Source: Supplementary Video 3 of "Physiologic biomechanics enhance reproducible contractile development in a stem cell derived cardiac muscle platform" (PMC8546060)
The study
The authors grow purified cardiac muscle cells made from human pluripotent stem cells on soft (8 kPa) PDMS rubber printed with fibronectin rectangles, 308 × 45 µm (7:1), seeded for about 6–12 cells per rectangle. Each group of cells is called a two-dimensional cardiac muscle bundle (2DMB). They study how shape and mechanical load affect these cells.

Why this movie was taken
It is a representative basic recording of a single 2DMB, of the kind used for motion measurement. It is live transmitted-light imaging (called brightfield; the methods specify DIC) with a 40× objective, in one grey panel, with no fluorescent marker. The elongated strip across the frame is the 2DMB. No drug or pacing is mentioned. The cell line and age are not given for this movie; 2DMBs were usually assessed 8 days after the media change, at about differentiation day 32. The methods give 50 frames per second for such recordings, but the playback rate of this file is not stated. No clock or scale bar is printed.

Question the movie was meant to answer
Does the strip move during the recording, and if so, in what direction and how evenly along its length?

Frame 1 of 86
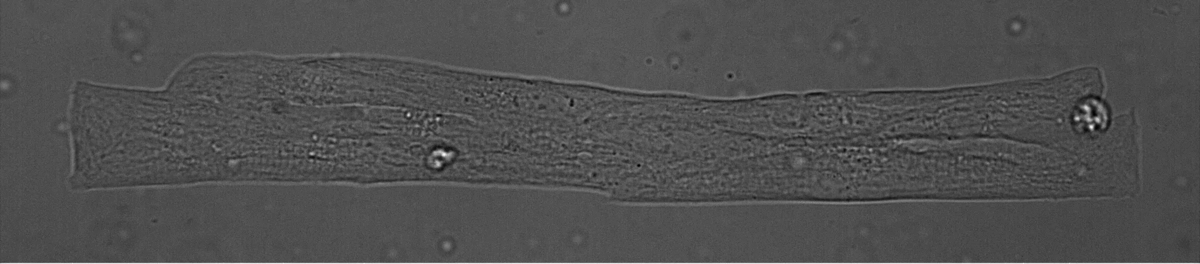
This bundle is a small sheet of human stem-cell-derived cardiomyocytes that has filled its fibronectin rectangle and taken on its long, narrow shape. The cells spread edge to edge, and fine fibrous texture runs mostly lengthwise, as expected if the confinement has aligned their myofibrils. Faint cross-banding in places is probably sarcomeres, though without a label I can't confirm it. The long internal seams are probably borders between neighbouring cells, and the granular clusters along the midline may be organelles around nuclei.

In such cells, a spontaneous action potential normally opens L-type calcium channels, calcium binds troponin, and myosin pulls on actin. Gap junctions carry the excitation between neighbours, while adherens junctions and integrins pass force along the bundle and into the 8 kPa rubber. The rubber's elasticity and the cells' own titin then help restore length. The recording asks whether these cells shorten together along the bundle's axis, and how evenly.

The bundle is intact and its ends still look attached, but one frame can't show whether it is resting or mid-beat. The rounded, granular body at one end is probably a dead or detaching cell; if it is attached, its displacement will report the motion of the bundle beneath it.

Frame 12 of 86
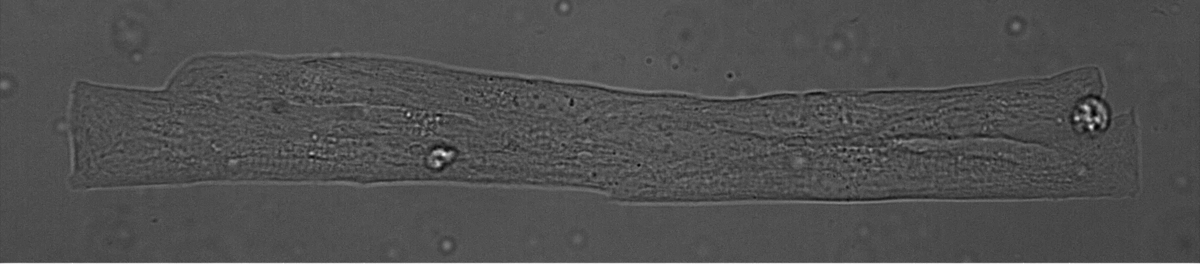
The bundle is quiet over this interval: its ends, edges, internal granules and the rounded body near one end all hold position, with no shift along or across the long axis. Because the cells neither shorten nor re-lengthen, this is most likely the rest between beats (diastole) rather than part of a twitch; a held contraction would also look still, so a later beat must settle it. If the frames are 50 per second, the pause lasts at least about 0.2 s.

In resting cardiomyocytes, calcium is kept low by SERCA and the sodium-calcium exchanger, so tropomyosin blocks most myosin binding sites. The membrane probably drifts toward threshold meanwhile, since stem-cell-derived cells often pace themselves.

Near one long edge, evenly repeated cross-bands run perpendicular to the axis, strengthening the earlier reading of sarcomeres in register. Myofibrils oriented this way should pull mainly lengthwise when activated.

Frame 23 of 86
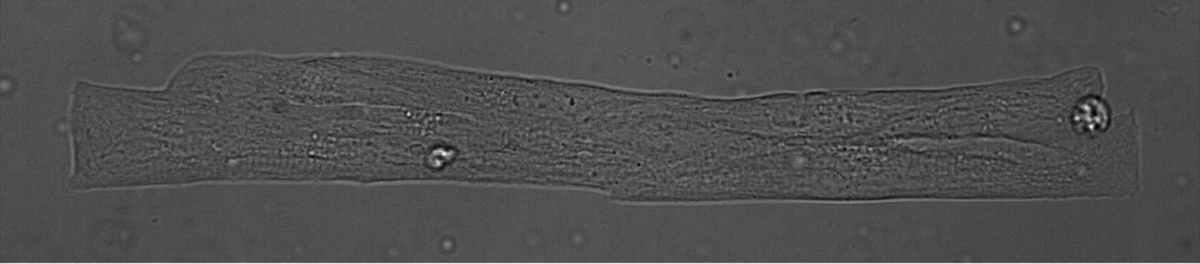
The bundle is still at rest: its ends, edges and internal granules hold position, and the cross-bands near the long edge keep their place and spacing, so I see no local shortening or slow creep either. The continued stillness makes a held contraction less likely. If the recording runs at 50 frames per second, the quiet period now spans at least about 0.45 s, whereas a normal twitch in such cells peaks only briefly before relaxing.

Unchanging band spacing, about 2.1 µm if the bundle fills its 308 µm rectangle, suggests that the myofibrils sit at a steady resting length, with any passive tension in the cells balanced by their adhesions to the rubber. Nor is there any sign of one cell twitching alone or of a visible calcium-wave-like ripple, though calcium and voltage can change without showing in this contrast. The bundle is probably waiting for its next pacemaker depolarization; these frames alone don't show whether it beats.

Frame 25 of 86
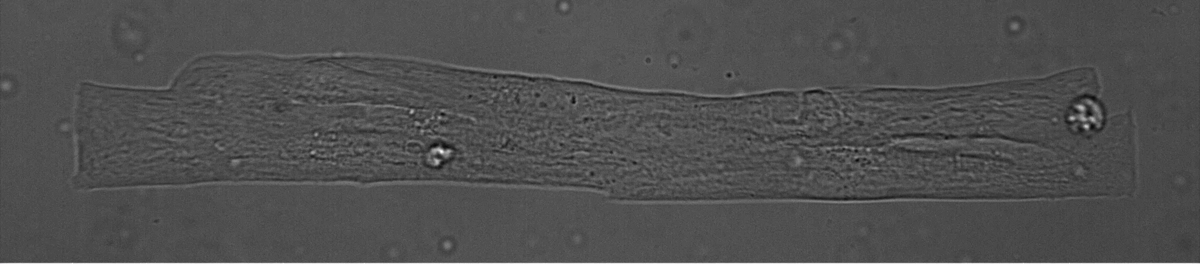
The bundle has begun to beat: both ends pull inward along the long axis, so the earlier quiet was diastole rather than a held contraction. The first sign is subtle: both ends move in by only about 0.2 µm, together, as a rounded contour and a sharper edge appear in one cell along the upper margin. One frame later both ends have moved in by about 1 µm, and the rounded body has travelled with its end, so it is attached. Specks just outside the two ends also move inward, in opposite directions and by less, while specks far from the ends hardly shift along the axis. That rules out stage drift and suggests that the rubber is being drawn in with the cells.

An action potential has probably spread through gap junctions, and calcium released from the sarcoplasmic reticulum is now letting myosin pull. At typical conduction speeds it would cross this bundle within a single frame at 50 frames per second, so the local change in one cell may reflect uneven mechanics rather than the pacemaker site.

The pull is not uniform: some interior granules shift only slightly, and not all the same way, probably because neighbouring cells pull against one another. The cross-bands near the long edge fade, so I can't measure sarcomere shortening there.

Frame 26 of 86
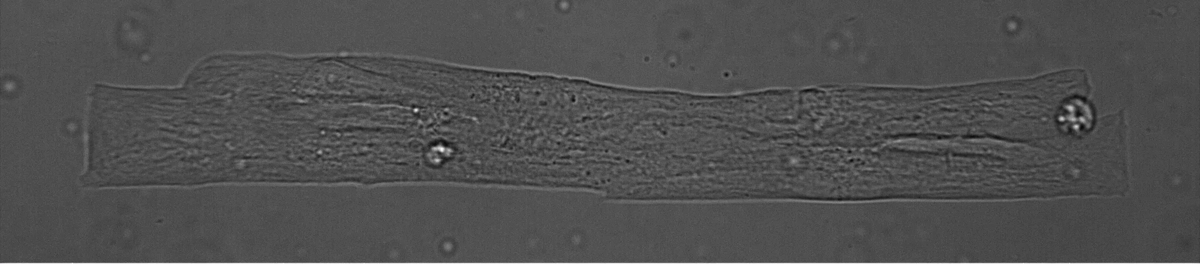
The bundle is still in the rising phase of its twitch, and both ends are pulled further inward along the long axis, by nearly equal amounts of about 2.6 µm in this single frame. The interior is less orderly. The bright granular body barely shifts, but granules just above it move about 1.3 µm toward the middle, and the step in the lower edge is drawn about 1.1 µm away from the rounded body. Neighbouring strands are therefore already sliding past one another, and the still point of the shortening differs between them, probably because cells pull with unequal force or timing.

At the rounded-body end, the body and the adjoining upper corner travel slightly farther than the lower terminal edge, perhaps because that edge is held more firmly by its adhesions. The long seam nearby shortens and sharpens, consistent with neighbouring cells being compressed lengthwise. Along the middle, the upper margin now bulges outward by about 1 µm, so the shortening cells are taking up part of their volume by widening, and perhaps the rest by thickening upward. Cross-bridge cycling is evidently still outpacing the elastic recoil of rubber and titin, with no relaxation yet.

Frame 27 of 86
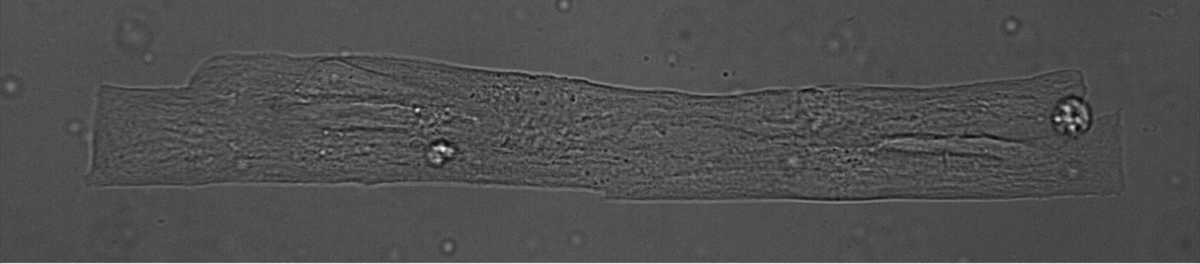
The bundle is still shortening, so cross-bridge force is still winning against the elastic resistance of the rubber and the cells. Both ends move inward again almost purely along the long axis, as expected if the myofibrils are aligned that way. At the end away from the rounded body, the upper corner now outpaces the lower one by about 1.5 µm, so the terminal edge begins to tilt, while granules near the middle hardly move.

At the other end, the rounded body, the neighbouring cell edge and the nearby seam all shift inward together, so the force is transmitted through much of that region. The smooth outermost flap follows by slightly less. It shows little of the lengthwise fibrous texture seen farther in, so it may hold few myofibrils and be dragged by its neighbours while its adhesions load the rubber. The terminal edge stays continuous and follows the pull, and specks just beyond both ends are drawn in too, which suggests that the rubber deforms beneath and beside the cells. Peak contraction has not yet been shown.

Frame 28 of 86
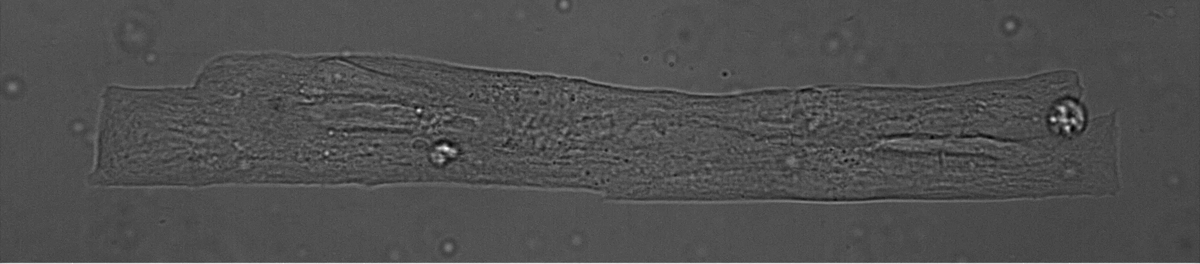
The bundle is still in systole, with cross-bridges gaining on the elastic load: both ends move inward again along the long axis. At the end away from the rounded body, the upper corner still outpaces the lower one, so the terminal edge tilts further, perhaps because pull or adhesion differs across the width; the rest of that edge moves about as far as the opposite end.

In this step, movement falls off from the ends through the bright granular body toward a nearly still middle, the pattern expected if cells shorten along much of the length toward a mechanically balanced centre. The granular body itself has now joined in, moving about 1 µm toward the middle.

Beside the rounded body, the cell corner and nearby granules travel by nearly the same amount, while the smooth flap moves slightly farther than they do, starting to make up its earlier lag. This outermost region is thus mostly carried inward, with little shortening of its own, probably by myofibrils farther in. The step size changes together at every landmark from frame to frame, so the file probably skips some camera frames; counting those, visible shortening has lasted roughly 120 ms at 50 frames per second, and no overall relaxation has started.

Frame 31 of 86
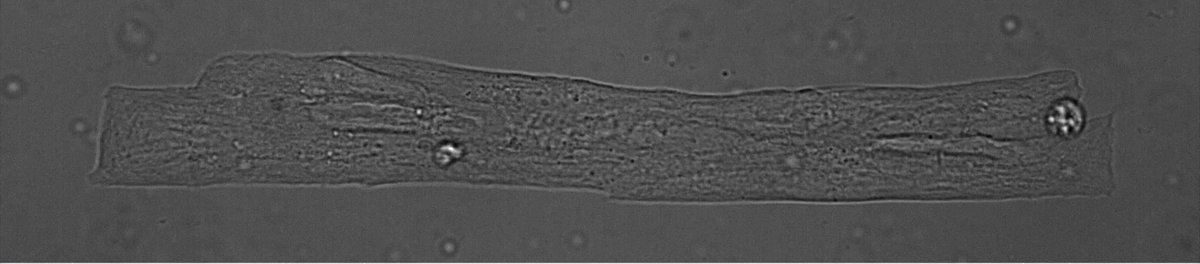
The bundle is in late systole and reaches its peak: the inward pull at both ends slows to a creep and the rounded body stops, while the smooth flap beside it still edges inward. Cross-bridge force is probably near balance with the stretched rubber. The bundle is now about 5% shorter than at rest, in line with the roughly 5% reported for such bundles (PMC12784218). At 50 frames per second, counting skipped frames, shortening has taken roughly 200 ms.

While the ends slow, the interior keeps rearranging. In the half away from the rounded body, the bright granular body and granules in the lower cells keep moving toward the middle. The step in the lower edge, drawn away from the rounded body earlier, now reverses and moves back toward it. The stretch between the far end and the granular body therefore starts to re-lengthen slightly while the rest of the bundle still shortens. A bright granule just above stays put, and fine marks in the upper cell drift the other way by about 1 µm. Neighbouring strands thus shear past one another, from differing force, timing or adhesion.

A curved line also emerges beyond the upper cell's diagonal seam, probably a cell border or membrane fold made visible by compression.

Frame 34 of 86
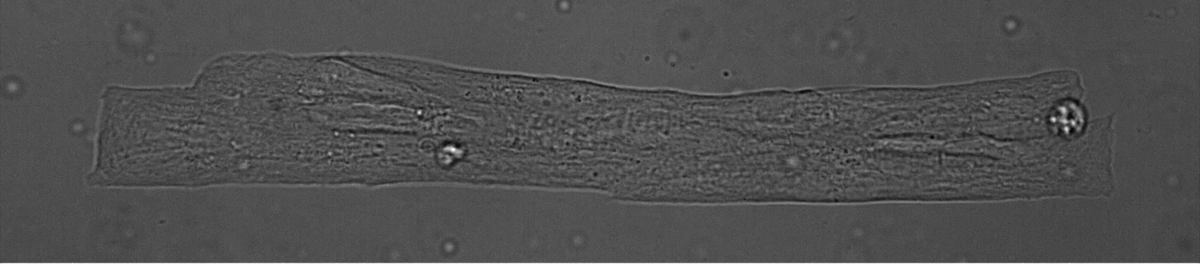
The bundle has passed its peak and begun to relax: the end away from the rounded body creeps outward along the long axis, and the rounded body and adjoining cell corner move back by about 0.5 µm. The smooth flap has not turned; its terminal edge creeps inward very slightly before stalling, so the terminal regions do not relax at the same moment. At 50 frames per second, counting skipped frames, the shortening phase lasted roughly 200 ms. Calcium is probably being returned to the sarcoplasmic reticulum by SERCA and expelled by the sodium-calcium exchanger, so fewer cross-bridges form and the stretched rubber, with elastic elements in the cells, starts to restore length.

Relaxation is uneven inside too. The bright granular body and the step in the lower edge keep moving toward the rounded-body end while the opposite end retreats, so the stretch between that end and the granular body lengthens first; the stretch on the other side stays at its shortest. The lower central cells are probably still pulling, or being carried by recoil of the rounded-body side. The bright granule just above holds still, so strands continue to slide past one another.

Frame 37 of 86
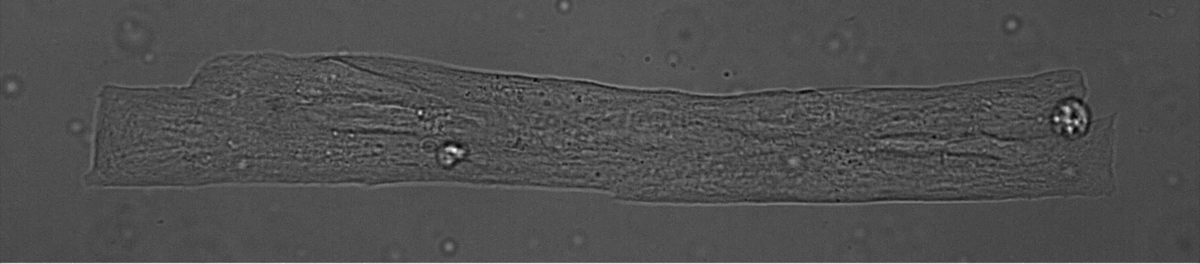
The bundle is now relaxing steadily: both ends slide outward along the long axis by small steps, reversing the inward pull. The cells are probably lowering cytosolic calcium, so cross-bridges detach faster than they re-form and the deformed rubber, helped by titin, draws the bundle back out. A gradual return rather than a snap suggests that declining active force still brakes the recoil.

Beside the rounded body, the cell corner returns with it by about 1 µm, while the smooth flap only begins to turn and moves less than half as far. A late follower in both directions would fit a flap that is carried passively against its own adhesions, though cells just behind it that shorten late would give the same lag. At the opposite end, the upper corner appears to retreat slightly more than the lower, undoing some of the earlier tilt.

The bright granular body barely moves, still edging toward the rounded-body end, and the granule above it nearly stays put. The central cells beyond it shift about 0.6–1 µm toward the rounded-body end. The bundle thus re-extends to either side of the granular body, so its still point lies off centre. No second contraction interrupts the return.

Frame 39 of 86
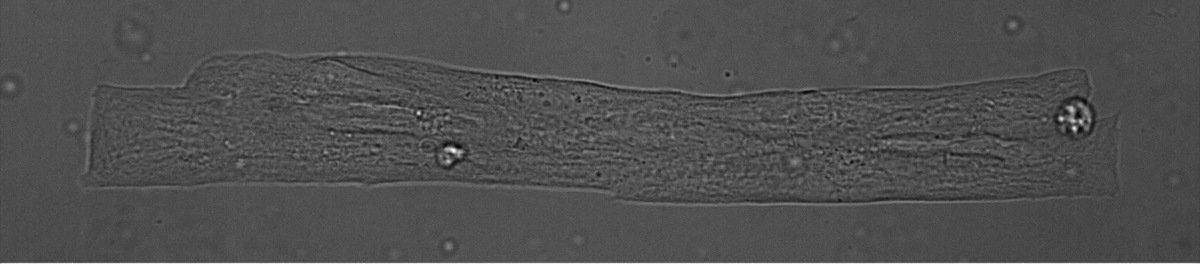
The bundle is still lengthening, so relaxation continues with no new beat: both ends move outward along the long axis in each frame, now faster than before. Calcium removal probably keeps lowering the number of attached cross-bridges, letting the strained rubber and titin restore length. At 50 frames per second, counting skipped frames, relaxation has already lasted roughly 200 ms, close to the shortening phase, and about 70% of the peak shortening still remains.

The recovery is graded. Beside the rounded body, the long seam's outer end moves out by about 1 µm and its inner end by about half that, so the cells along it are re-extending rather than simply being carried. Toward the opposite end, displacement likewise grows from the nearly still granular body outward. This supports distributed length change about a balanced zone.

The rounded body and adjacent cell corner again travel slightly farther than the smooth flap, so the gap between them narrows a little more. That fits a passive flap held by its own adhesions, although weaker coupling to its neighbours or late-shortening cells behind it could also explain the lag.

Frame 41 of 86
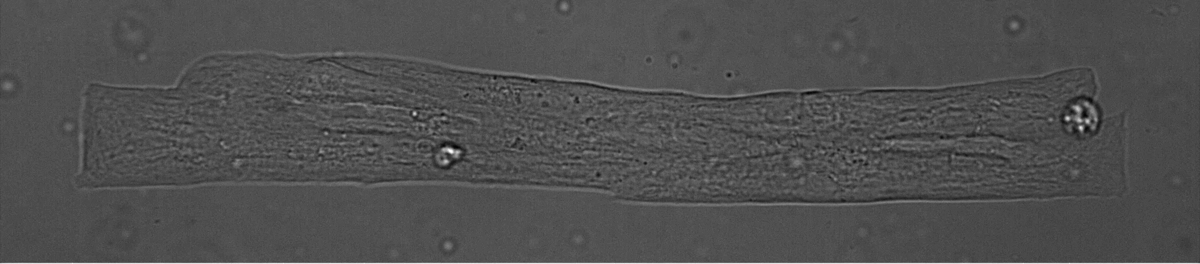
Relaxation is gathering speed: both ends move outward along the long axis at more than twice the pace of the early return. The second frame's larger step is probably due mostly to skipped camera frames, but the acceleration remains when those are allowed for. As calcium falls and cross-bridges detach, the remaining active force probably no longer holds back the elastic recoil. In isolated myofibrils, a slow early relaxation likewise gives way to a faster one as sarcomeres lengthen (PMC7932984).

The interior now joins in. The bright granular body and the granule above it shift by about 1 µm toward the end away from the rounded body, so the cells there have stopped resisting that end's return. Its upper corner retreats farther than the lower, undoing the systolic tilt. The smooth flap now recoils slightly farther than the rounded body, so it has started to make up its lag, although it is still displaced inward by about 1 µm more.

Specks beyond both ends creep outward in opposite directions, more so close to the bundle, probably carried by rubber springing back.

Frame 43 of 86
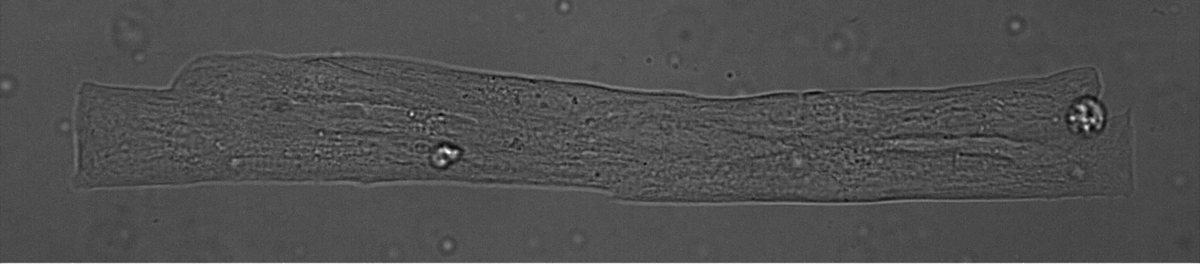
The bundle is in its faster phase of relaxation, and both ends recoil along the long axis, though allowing for skipped frames the pace is probably just past its maximum. At 50 frames per second, counting those frames, relaxation has lasted roughly 340 ms, so it now outlasts shortening, and about four-fifths of the shortening has been recovered. This is probably because removing calcium and detaching cross-bridges take longer than switching them on.

The half away from the rounded body now recoils more coherently: the bright granular body, the granule above it and the step in the lower edge all shift toward that end. The end itself moves farther, so the cells between have lengthened again and are back at about their resting length. Its upper corner again returns faster than the lower, as though the more compressed side has more to recover.

At the other end, the smooth flap now moves out clearly farther than the rounded body, making up most of its lag and leaving only about 0.5 µm. Specks just beyond both ends continue outward, supporting elastic recoil of the rubber beneath.

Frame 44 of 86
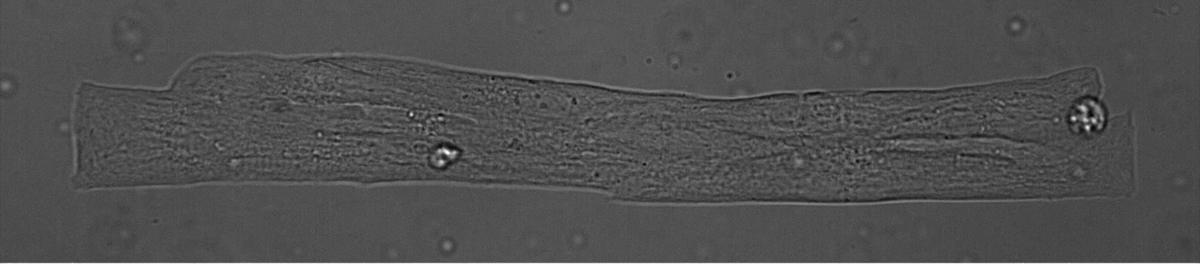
The bundle is still relaxing, but the recoil has clearly slowed, and it now reaches well into the interior on both sides of the middle. Both ends move outward by only about 0.3–0.4 µm. The bright granular body follows the end away from the rounded body, while granules, a pale spot and fine seams in the central cells on the other side shift slightly toward the rounded body. The two halves therefore separate about a nearly still zone near the centre, as expected if declining cross-bridge force lets rubber and titin re-extend cells along most of the length. The lower margin slides lengthwise with hardly any sideways movement, so the recoil stays axial.

A small V-shaped line among the central cells shifts along with the granules beside it, so this patch is carried back without visible shear. It is probably a cell border or membrane fold.

At 50 frames per second, counting skipped frames, relaxation has lasted roughly 360 ms. Only about one-seventh of the peak shortening remains, so little elastic force is probably left to drive the rest.

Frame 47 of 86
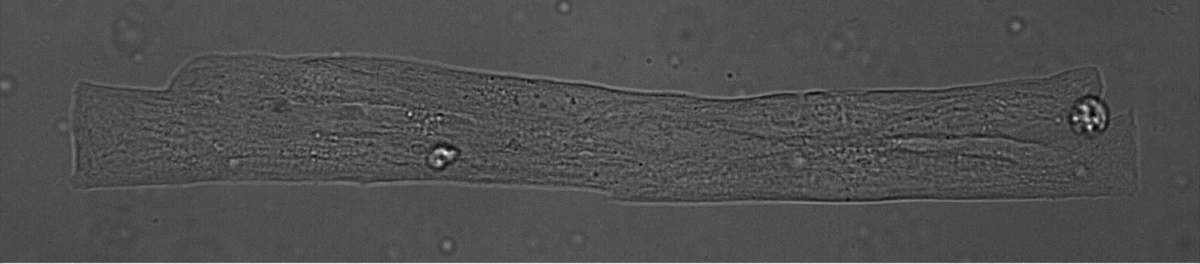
The bundle is still relaxing, but the recoil tapers at both ends: each moves out over the first frames and then by a much smaller step in the last. This is expected as few cross-bridges remain attached and the rubber and titin near their resting strain, leaving less elastic force to drive re-extension. At 50 frames per second, counting skipped frames, relaxation has lasted roughly 440 ms, about twice the shortening phase, and only about 6% of the shortening remains.

In the half away from the rounded body, the bright granular body and the end itself shift outward by about the same 0.5 µm. The cells between them are therefore close to their resting length and are simply carried, while tissue nearer the middle is still re-extending.

The smooth flap moves out with the rounded body, its terminal edge slightly farther, so its lag closes. That late catch-up fits passive elastic recoil rather than active movement, though it could also follow the last relaxing cells behind it. The sides show no clear sideways displacement, and no new beat interrupts the return.

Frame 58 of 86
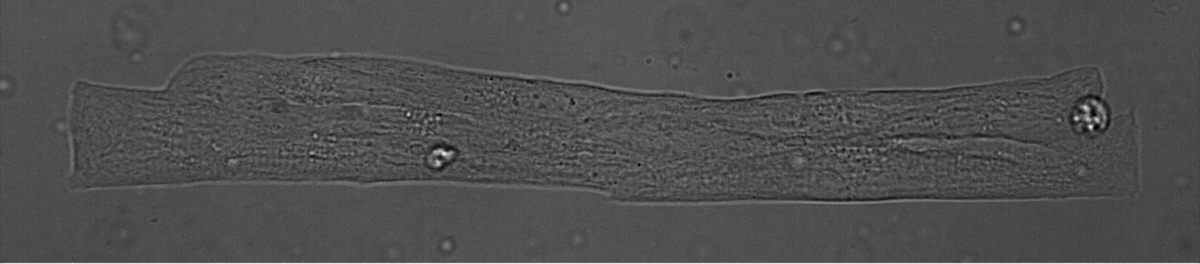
The bundle is finishing its relaxation and settling into diastole: the ends and the bright granular body creep outward by only a residual few tenths of a micrometre, and the rounded body and smooth flap then hold nearly still. With little active force left, the elastic recoil of rubber and titin is probably almost spent, so the last re-extension fades gradually, likely slowed by viscous drag within the cells and residual calcium removal.

The flap's terminal edge and the rounded body end up holding their spacing, so no further catch-up is evident. The attached, straight terminal edges show that the adhesions survived this load cycle.

No cell twitches on its own and no second beat starts. At 50 frames per second, counting skipped frames, about 0.95 s has passed since this beat began, so this interval alone implies a rate below roughly 63 beats per minute. SERCA and the sodium-calcium exchanger are probably holding calcium low while the pacemaker potential rebuilds, although neither is visible here.

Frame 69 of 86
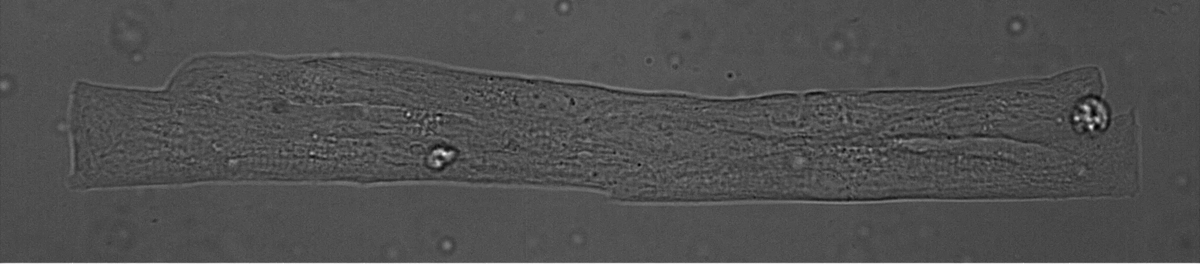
The bundle is back in diastole: both ends, the bright granular body, the rounded body and the smooth flap all hold position, and the residual outward creep seen earlier has stopped. Passive tension in the cells is therefore probably balanced again by their adhesions and the rubber, with too little active force to deform either visibly. Beside the rounded body, the cell corner, fine lengthwise texture and seam also keep their spacing, so I see no local twitch, after-contraction or visible calcium-wave-like ripple there.

At 50 frames per second, counting skipped frames, about 1.25 s has now passed since the beat began without another, which lowers the upper limit for this interval to roughly 48 beats per minute. The membrane may be drifting toward threshold, as in other self-pacing stem-cell-derived cardiomyocytes, but this contrast reports movement rather than voltage or calcium. One beat also can't show whether the rhythm is regular.

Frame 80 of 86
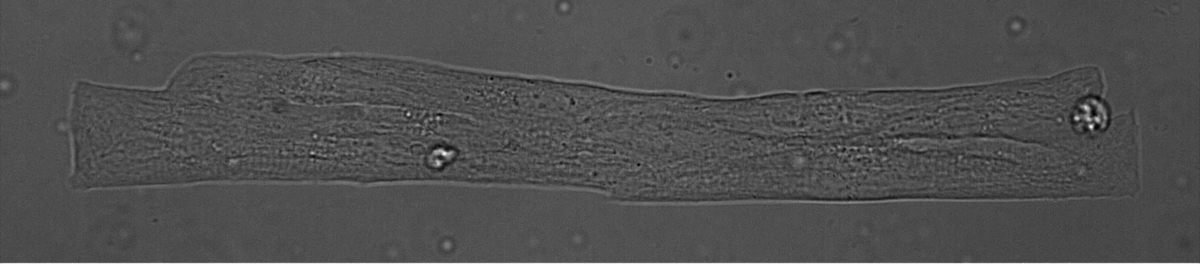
The bundle remains in diastole, with no second beat: both ends, the rounded body, the smooth flap and the bright granular body hold position. Near the middle, where strands slid past one another during the twitch, the dark granules beneath the upper margin, the fine seams and the V-shaped line also keep their spacing. The strands are therefore no longer visibly re-lengthening or shifting load between them, which fits cells held at a steady passive tension by titin, their adhesions and the rubber.

At 50 frames per second, counting skipped frames, about 1.55 s has passed since the beat began, so this interval implies a rate below roughly 39 beats per minute. The cells are probably keeping cytosolic calcium low while any pacemaker depolarization stays below threshold. Stillness here rules out visible contraction, but not small calcium or voltage changes.

